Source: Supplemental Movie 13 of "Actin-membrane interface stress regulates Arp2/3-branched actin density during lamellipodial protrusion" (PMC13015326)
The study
The authors use mouse fibroblasts with endogenously tagged Arp2/3 complex, unable to make their own fibronectin, to ask how the surface under the cell and mechanical conditions around it affect branched actin in protrusions.

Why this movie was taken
It most likely is the untreated control for a test of raised extracellular viscosity, in which other cells receive 0.6% methylcellulose at 10 min. The movie's caption is cut off before any treatment is named, so the identification rests on file number and figure legend. The cell sits on glass coated with poly-L-lysine, to which cells attach by charge. It expresses endogenously labelled Arpc2-mScarlet (Arp2/3 complex, apparently magenta) and GFP-Paxillin (adhesion protein, apparently green), merged in one confocal panel. The clock, read as min:s, runs from 00:00 to 58:45, about 75 s between distinct frames. Scale bar 10 µm.

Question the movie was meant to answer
How do the cell's spread area and shape, and the distribution of labelled Arp2/3, behave over about an hour on this surface without added methylcellulose?

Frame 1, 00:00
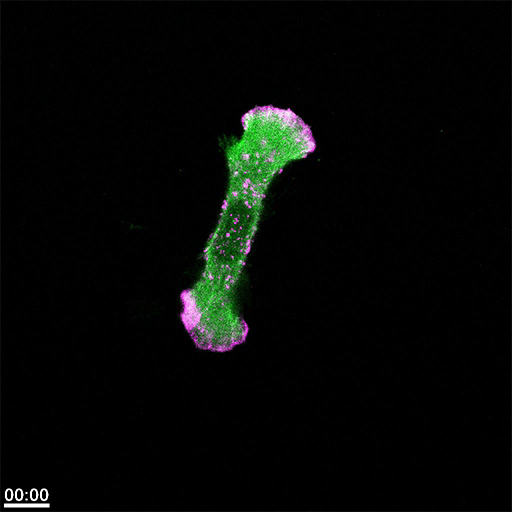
This fibroblast is building branched actin at both ends at once, so it is stretched between two opposing lamellipodia with no single front. Arp2/3 complex, activated at the membrane by WAVE downstream of Rac, nucleates new filaments off existing ones, and their growth pushes the edge outward. Normally, integrins gripping fibronectin recruit paxillin into adhesions that hold these protrusions and feed back to Rac. Here the cell makes no fibronectin and sits on poly-L-lysine, which holds it largely by charge. The movie therefore asks how far it spreads, and where Arp2/3 stays, with little integrin ligand and probably no added viscosity.

At this point Arpc2 lines the rim of a broad fan at one end and a smaller one at the other, where a dense flank patch may be a ruffle or thickened lamellipodium. The narrow shaft between them, about 10 µm wide in a cell some 55 µm long, has concave sides near the fans, consistent with tension between the ends. Paxillin is mostly diffuse in the cytoplasm and dimmer over the presumed nucleus, without obvious large focal adhesions, as expected if integrins are weakly engaged. Arpc2 puncta along the shaft are probably endocytic or endosomal actin, though small actin-rich contacts are possible.

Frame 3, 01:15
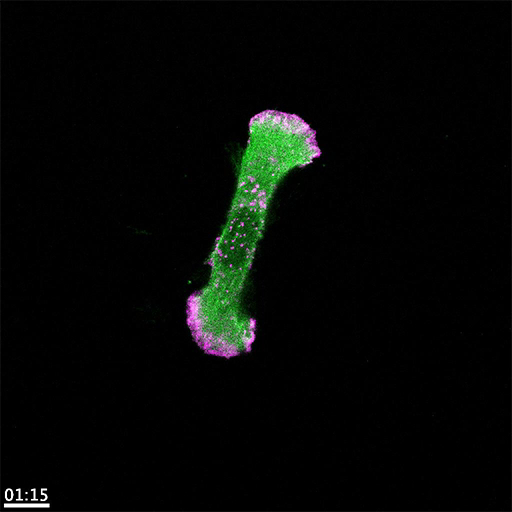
Both lamellipodia keep nucleating branched actin while barely advancing, so the cell stays stretched with neither end winning. The whole field, background specks included, drifted about 1.5 µm; allowing for that, the tips at both ends moved only a few tenths of a micrometre. Polymerization at the membrane is probably offset by retrograde flow, since weak integrin anchorage would let the network slip backward.

Arp2/3 is nonetheless redistributing. In the smaller fan, the dense flank patch has thinned into a rim band that continues around to the tip, which fits a ruffle flattening or dispersing, while the opposite corner has pushed out a short Arpc2-rich lobe.

The main shape change is behind the larger fan, where one shoulder of the neck has pulled in by 1–2 µm, leaving faint paxillin-containing strands outside, probably retraction fibres. Local detachment under cortical tension would explain this. Arpc2 puncta in the shaft have rearranged, and some near the fan are gone, as expected for short-lived endocytic or vesicle-associated actin.

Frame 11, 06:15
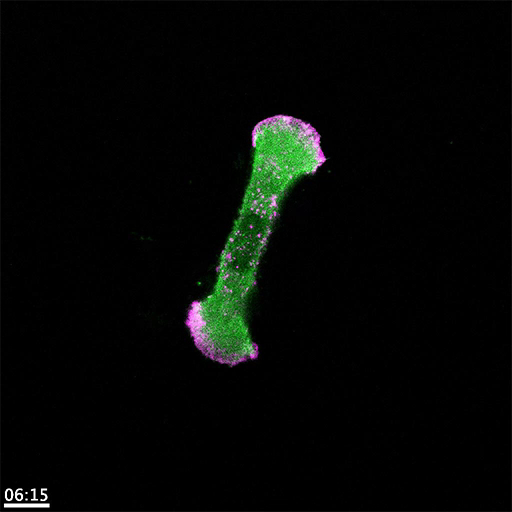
The cell is still working both lamellipodia against each other, with almost no net gain: once the roughly 2 µm field drift is subtracted, both tips have moved less than 0.5 µm, and only one flank of the smaller fan has advanced, by about 1 µm.

That flank is where Arp2/3 keeps returning. Its band was patchy and drawn in at 02:30, then dense by 03:45 and still dense now, so the thinning noted earlier was part of a cycle rather than lasting dispersal. Repeated ruffling or renewed Rac–WAVE activation would explain this. On the opposite side, the Arpc2-rich lobe has collapsed to a small knob at the corner, leaving a smoother concave edge, probably because weak adhesion could not hold it against tension.

Behind the larger fan, the shoulder has kept retracting, another 1–2 µm at the neck, so the margin there is now concave, and the strands outside it have faded. Arpc2 puncta keep rearranging, but their cluster between nucleus and larger fan persists, pointing to a stable trafficking region, possibly endosomal. Paxillin remains diffuse, without obvious large adhesions.

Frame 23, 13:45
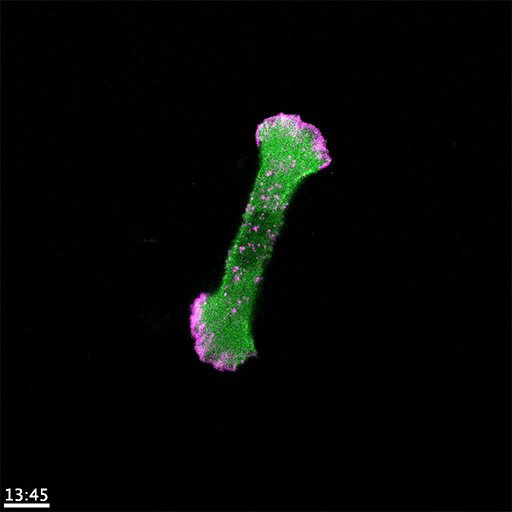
The cell is stretching slightly, mostly at its smaller end, and its branched actin is becoming patchier rather than settling on one front. After correction for about 0.6 µm of field drift, the smaller fan's tip has gained just over 1 µm in 7.5 min and the larger fan's about 0.5 µm, so protrusion still barely outpaces retrograde flow or retraction. The larger fan's smooth Arpc2 rim is now scalloped, suggesting that neighbouring stretches of membrane advance and stall independently.

In the smaller fan, the flank band thinned around 10:00, then thickened and extended about 2 µm back beside the shaft, another round of the earlier cycle. The opposite knob is gone, leaving a pointed corner with little Arpc2, probably shaped by tension.

Arpc2 patches also appeared on one side of the shaft, first near the smaller fan at 07:30–10:00, then beside the nucleus by 11:15, and were mostly gone by 13:45. These are probably brief lateral ruffles that fail to grow into a lamellipodium. The presumed nucleus slid nearly 3 µm toward the larger fan by 12:30, then more than halfway back by 13:45, probably under shifting pull from the two ends. No abrupt change follows 10:00, as expected for an untreated control.

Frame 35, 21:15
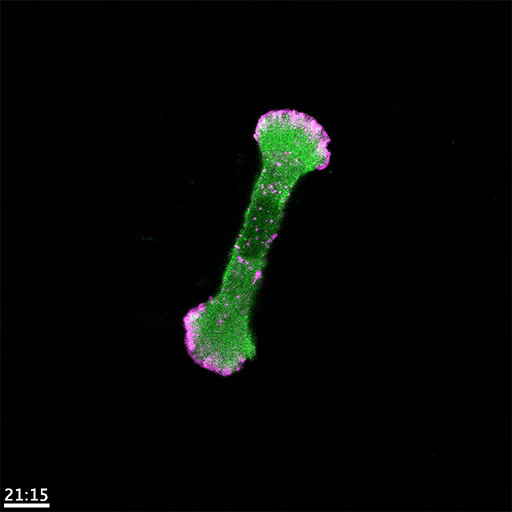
The cell keeps stretching slowly from both ends, with the smaller fan slightly ahead. After correcting for about 0.5 µm of drift, its tip and Arpc2-rich flank have each advanced roughly 1.5 µm, against about 1 µm at the larger fan's tip. The flank band thinned around 20:00 and thickened again by 21:15, while its rearmost end withdrew and the cleft beside the shaft opened into a slope. At the opposite corner, Arpc2 flickered on and off without starting a lasting lamellipodium.

In the larger fan, Arp2/3 again forms a fairly continuous, deeper band. One corner lost it at 20:00 and regained it by 21:15, so the patchiness I described at 13:45 was a passing fluctuation, probably from local Rac–WAVE switching.

Side patches recur on the shaft from 16:15, including a bright one just beyond the nucleus toward the smaller fan now, yet none spreads, perhaps because cortical tension or low Rac activity limits them there. The presumed nucleus has again slid toward the larger fan, by 2–3 µm since 16:15. Paxillin still shows no obvious large adhesions.

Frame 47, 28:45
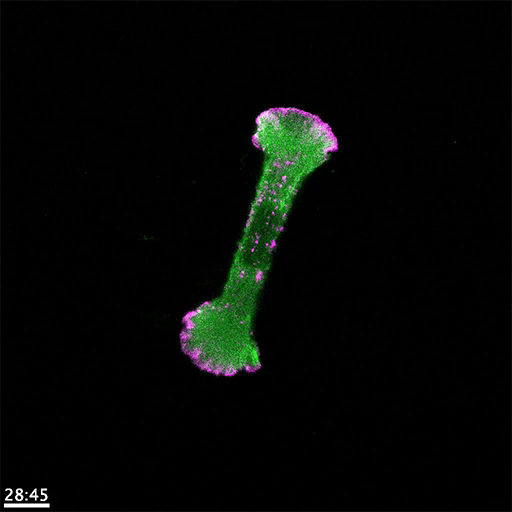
The cell has largely stopped lengthening and is now widening its two fans: with under 0.5 µm of drift removed, the tips gained only about half a micrometre while the smaller fan broadened by roughly 2 µm and the larger by 1–1.5 µm. One corner of the larger fan swung outward as the Arpc2-rich lobe behind it was lost, and a new small lobe formed opposite. Its deep Arpc2 band has narrowed centrally to a thin rim over a zone dim in paxillin too, perhaps a thinner or slightly lifted lamellipodium.

In the smaller fan, the flank band thinned around 25:00, recovered by 26:15 and has thinned again now, although the edge there pushed out about 1 µm, so advance and Arpc2 density do not simply rise together. The formerly Arpc2-poor corner built a lobe that outlasted its earlier flickers, beside a bright paxillin streak that could be an adhesion or a fold.

The shaft patch noted at 21:15 stayed fixed to the substrate for 7.5 min, so that one is not a brief lateral ruffle; an actin-rich contact is possible. The presumed nucleus slid 1–2 µm toward the smaller fan, probably under unequal pull.

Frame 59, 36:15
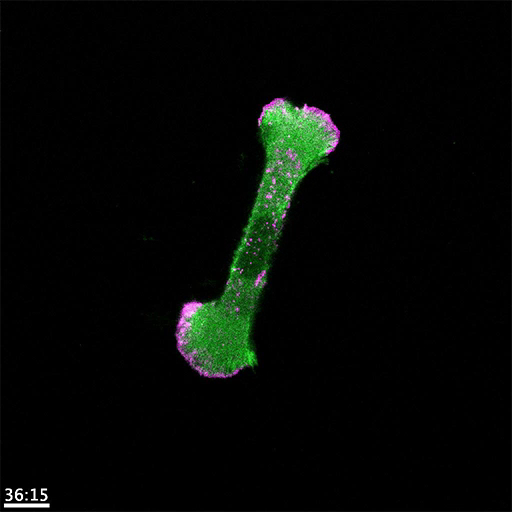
The larger fan has split its leading edge into two Arp2/3-driven lobes, and their advance, with a smaller gain at the other fan's tip, has resumed the cell's lengthening, so the stall at 28:45 was a pause. Arpc2 had refilled the fan's dim centre by 30:00. From 32:30 the rim became uneven, and by 35:00 an Arpc2-poor notch separated two lobes. Drift was negligible: each lobe gained roughly 2 µm while the notch ended near the old edge, suggesting a local failure of branching or a pinned spot. One rear corner withdrew, leaving a thin paxillin-containing strand, probably a retraction fibre.

The smaller fan's flank advanced almost 1 µm, again with dense Arpc2, while its opposite lobe collapsed. The paxillin streak there stayed in place, favouring an anchored contact, although a fold remains possible.

On the shaft, the Arpc2 patch just beyond the nucleus persisted and elongated, consistent with an actin-rich contact; another beside the nucleus faded after 33:45. The presumed nucleus slid a further 2 µm or so toward the smaller fan.

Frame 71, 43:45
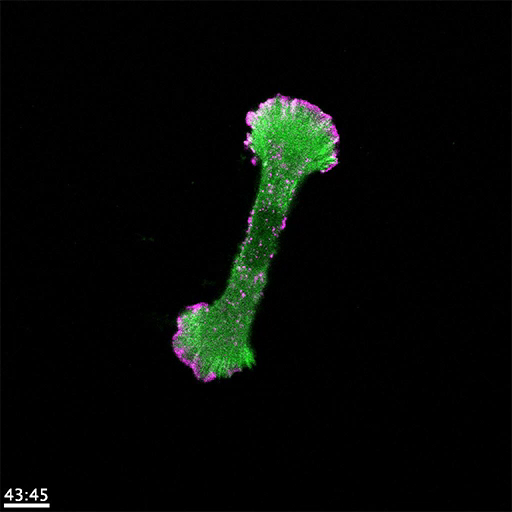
The larger fan has rejoined its two lobes into one broad front: Arp2/3-driven growth refilled the notch between 40:00 and 41:15, advancing it about 2 µm, so any block there was temporary. The fan then widened to 3–4 µm more than at 36:15 while the whole cell lengthened only 1–2 µm, and the cell's spread area rose by nearly a tenth, almost all of it in this fan. One rear corner lost rim Arpc2 at 38:45, burst outward at 41:15 where the retraction fibre had been, then rounded into the fan. The opposite side built, lost and rebuilt a lobe, now breaking into Arpc2 patches.

The smaller fan has gone the other way, its rim becoming scalloped and Arpc2-poor near the anchored corner. Short radial paxillin streaks now mark both fans, which may be small adhesions strengthening the weak grip, or folds in the lamellipodium.

The shaft's elongated Arpc2 patch broke up by 40:00, so it was a transient assembly, whereas new patches appeared beside the presumed nucleus. The nucleus moved back 2–3 µm toward the larger fan, probably reflecting a changed balance of pull.

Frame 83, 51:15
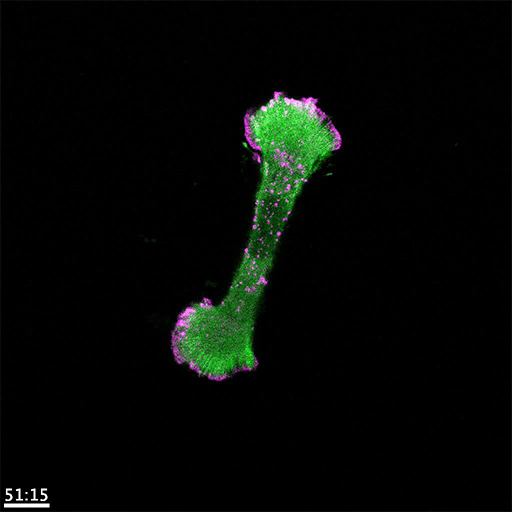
The larger fan now builds and loses its side lobes within one or two minutes, so Arp2/3 activity there yields little lasting spread. On one flank, an Arpc2-rimmed lobe became nearly cut off from the fan at 48:45, had gone by 50:00 leaving paxillin streaks behind, and was replaced by a new lobe by 51:15. The opposite rear corner thickened with Arpc2 at 46:15, then pulled back about 4 µm, also shedding short paxillin-containing streaks. These fit small adhesions or retraction-fibre remnants better than folds, at least there: gripped spots remain while tension pulls the cell off them.

With about 0.5 µm of drift removed, the cell did not lengthen: the larger fan's tip gained just under 1 µm and the smaller fan's drew back by about as much. The smaller fan rounded out as its flank gained just under 1 µm, while Arpc2 flickered on and off at its anchored corner, present again at 51:15.

The presumed nucleus slid about 2 µm further toward the larger fan, nearly all by 46:15, and the shaft patches beside it disappeared after that. Ahead of it, Arpc2 puncta gathered into a dense band from 47:30 to 50:00, then loosened, perhaps reflecting trafficking.

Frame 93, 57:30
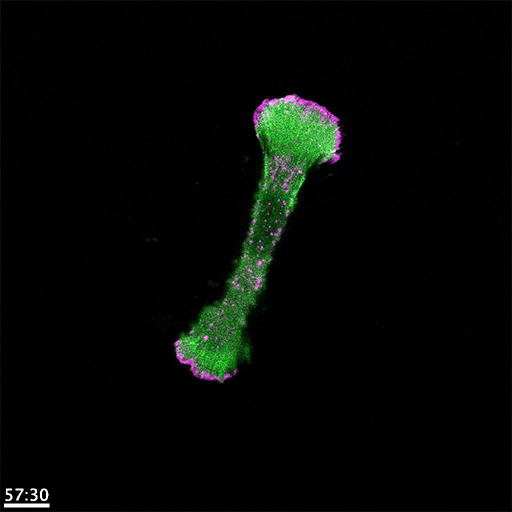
The smaller fan has lost much of its spread: Arp2/3 activity failed along its flank and tension drew both sides in, narrowing it by several micrometres. Its Arpc2 rim was still nearly continuous at 53:45, had shrunk to a few patches by 55:00–56:15, then returned around the tip by 57:30 as small lobes, while the flank stayed bare. The loss was probably a drop in Rac–WAVE activity or local detachment. The corner I called anchored also withdrew, leaving faint paxillin-containing material, so its grip was temporary.

The larger fan's side lobe was lost, rebuilt and lost again before returning, leaving a smoother rim across a front about 2 µm narrower. Overall length hardly changed, so the cell lost width without either end releasing.

Bright paxillin lines now follow the concave neck edges, perhaps elongated adhesions under tension or folded margins. On the shaft, the dense Arpc2 patch toward the smaller fan grew until 56:15, then dispersed, another transient assembly.

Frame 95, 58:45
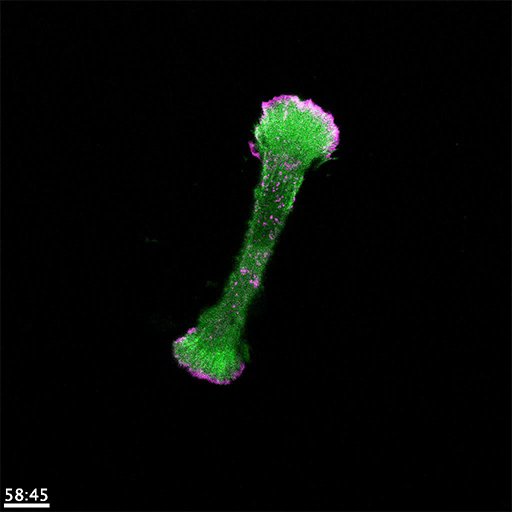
The smaller fan is rebuilding its front as Arp2/3 activity returns, so the failure seen before 57:30 was temporary. Its separate lobes have merged into a nearly continuous Arpc2 rim reaching both front corners, the notch has filled, and the front has widened by 1 µm or more, while the region behind stays narrow.

The larger fan redistributes its branched actin instead. Arpc2 deepened along much of the tip and one side but left the opposite side, exposing a ragged, paxillin-streaked edge. Beside the neck there, an Arpc2-rich crescent appeared, seemingly cut off; it is probably a new lobe or ruffle joined by membrane too thin or lifted to see. The other rear corner withdrew, leaving paxillin-containing strands, probably retraction fibres.

The presumed nucleus, steady since 46:15, slid 2–3 µm toward the larger fan in this one interval, perhaps as the thinned shaft behind it pulled or squeezed it forward. Length did not change, at roughly 65 µm against about 55 at the start. Over the hour the cell elongated modestly and ended with about a tenth more spread area, but Arp2/3 kept cycling at both ends without selecting one front.

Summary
This fibroblast builds Arp2/3-branched actin at two opposing ends, and its growth pushes out lamellipodia while tension keeps the shaft between them narrow. Retrograde flow and weak grip on poly-L-lysine probably cancel most of the push. The cell lengthened slowly, from about 55 µm at 00:00 to 65 µm by 43:45, pausing around 28:45, and then stopped. The fans fluctuated more. The larger split into two Arpc2-rimmed lobes by 35:00–36:15, refilled the notch by 41:15, then gained and lost side lobes within minutes. The smaller repeatedly thinned and rebuilt its flank band, rounded out by 51:15, lost most of its rim Arpc2 at 55:00–56:15, narrowed, and regained a nearly continuous rim by 58:45. Paxillin was mainly diffuse at first; a bright streak held one corner of the smaller fan from about 27:30 to 53:45, short streaks marked both fans by 43:45, and later retractions left paxillin-containing material behind. The presumed nucleus wandered: toward the larger fan by 21:15, toward the smaller by 36:15, then toward the larger again, with a last step at the end. Neither end became a lasting front.

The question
The movie answers this largely, for one cell. It stayed bipolar throughout, elongating by nearly a fifth (00:00, 13:45, 28:45, 43:45, 58:45). Its spread area rose slowly from about 675 µm² to about 840 µm² at 43:45, a gain of about a quarter, stayed near that until 51:15, then fell to about 750 µm² as the fans narrowed. Arpc2 stayed at the two fan rims and in shaft puncta, but the balance drifted: the smaller fan's rim held about 0.8 of the larger's signal for most of the hour and about half from 55:00 on. Both rims also dimmed, which bleaching could explain. No abrupt change followed 10:00 (compare 06:15 and 13:45), as expected without methylcellulose. In the companion movie, a cell given methylcellulose at 10:00 roughly tripled its area, from about 530 to over 1,700 µm², with thin Arpc2 rims and long paxillin streaks. That supports reading this movie as the untreated partner, although its control status is still inferred and one cell of each cannot measure the effect.

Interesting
1. The smaller fan's flank band thinned around 02:30, 10:00, 20:00, 25:00, 28:45, 33:45 and 40:00, recovering each time. This could be cyclic Rac–WAVE activation, repeated ruffling, or an excitable actin network that makes transient lamellipodia without a signalling trigger for each one, as has been modelled [PMC3914813]. I am fairly sure of the recurrence, and the gaps look irregular. Faster imaging with a Rac biosensor, plus side views to detect ruffles, would test it.

2. Paxillin streaks appeared without self-made fibronectin. The one at the smaller fan's corner moved no more than about 2 µm in some 25 min before the corner gave way, and others remained when the edge withdrew. Integrins may bind other secreted or serum-derived ligands. I am moderately sure that some are contacts; folds remain possible elsewhere. TIRF with active-integrin staining, serum-free medium and integrin blocking would test this.

3. Arpc2 patches on the shaft assemble without making lamellipodia. One stayed within about 1–2 µm of the same place from 20:00 to 37:30 while the nucleus slid more than 3 µm past it, then broke up by 40:00, so it was probably tied to the substrate side. It could be an actin-rich contact or a clathrin plaque, which in other cells depends on Arp2/3 and carries adhesion machinery [PMC5511353]. I am confident it persisted, unsure what it is. TIRF with F-actin, cortactin and clathrin markers would help, as would Arp2/3 inhibition.

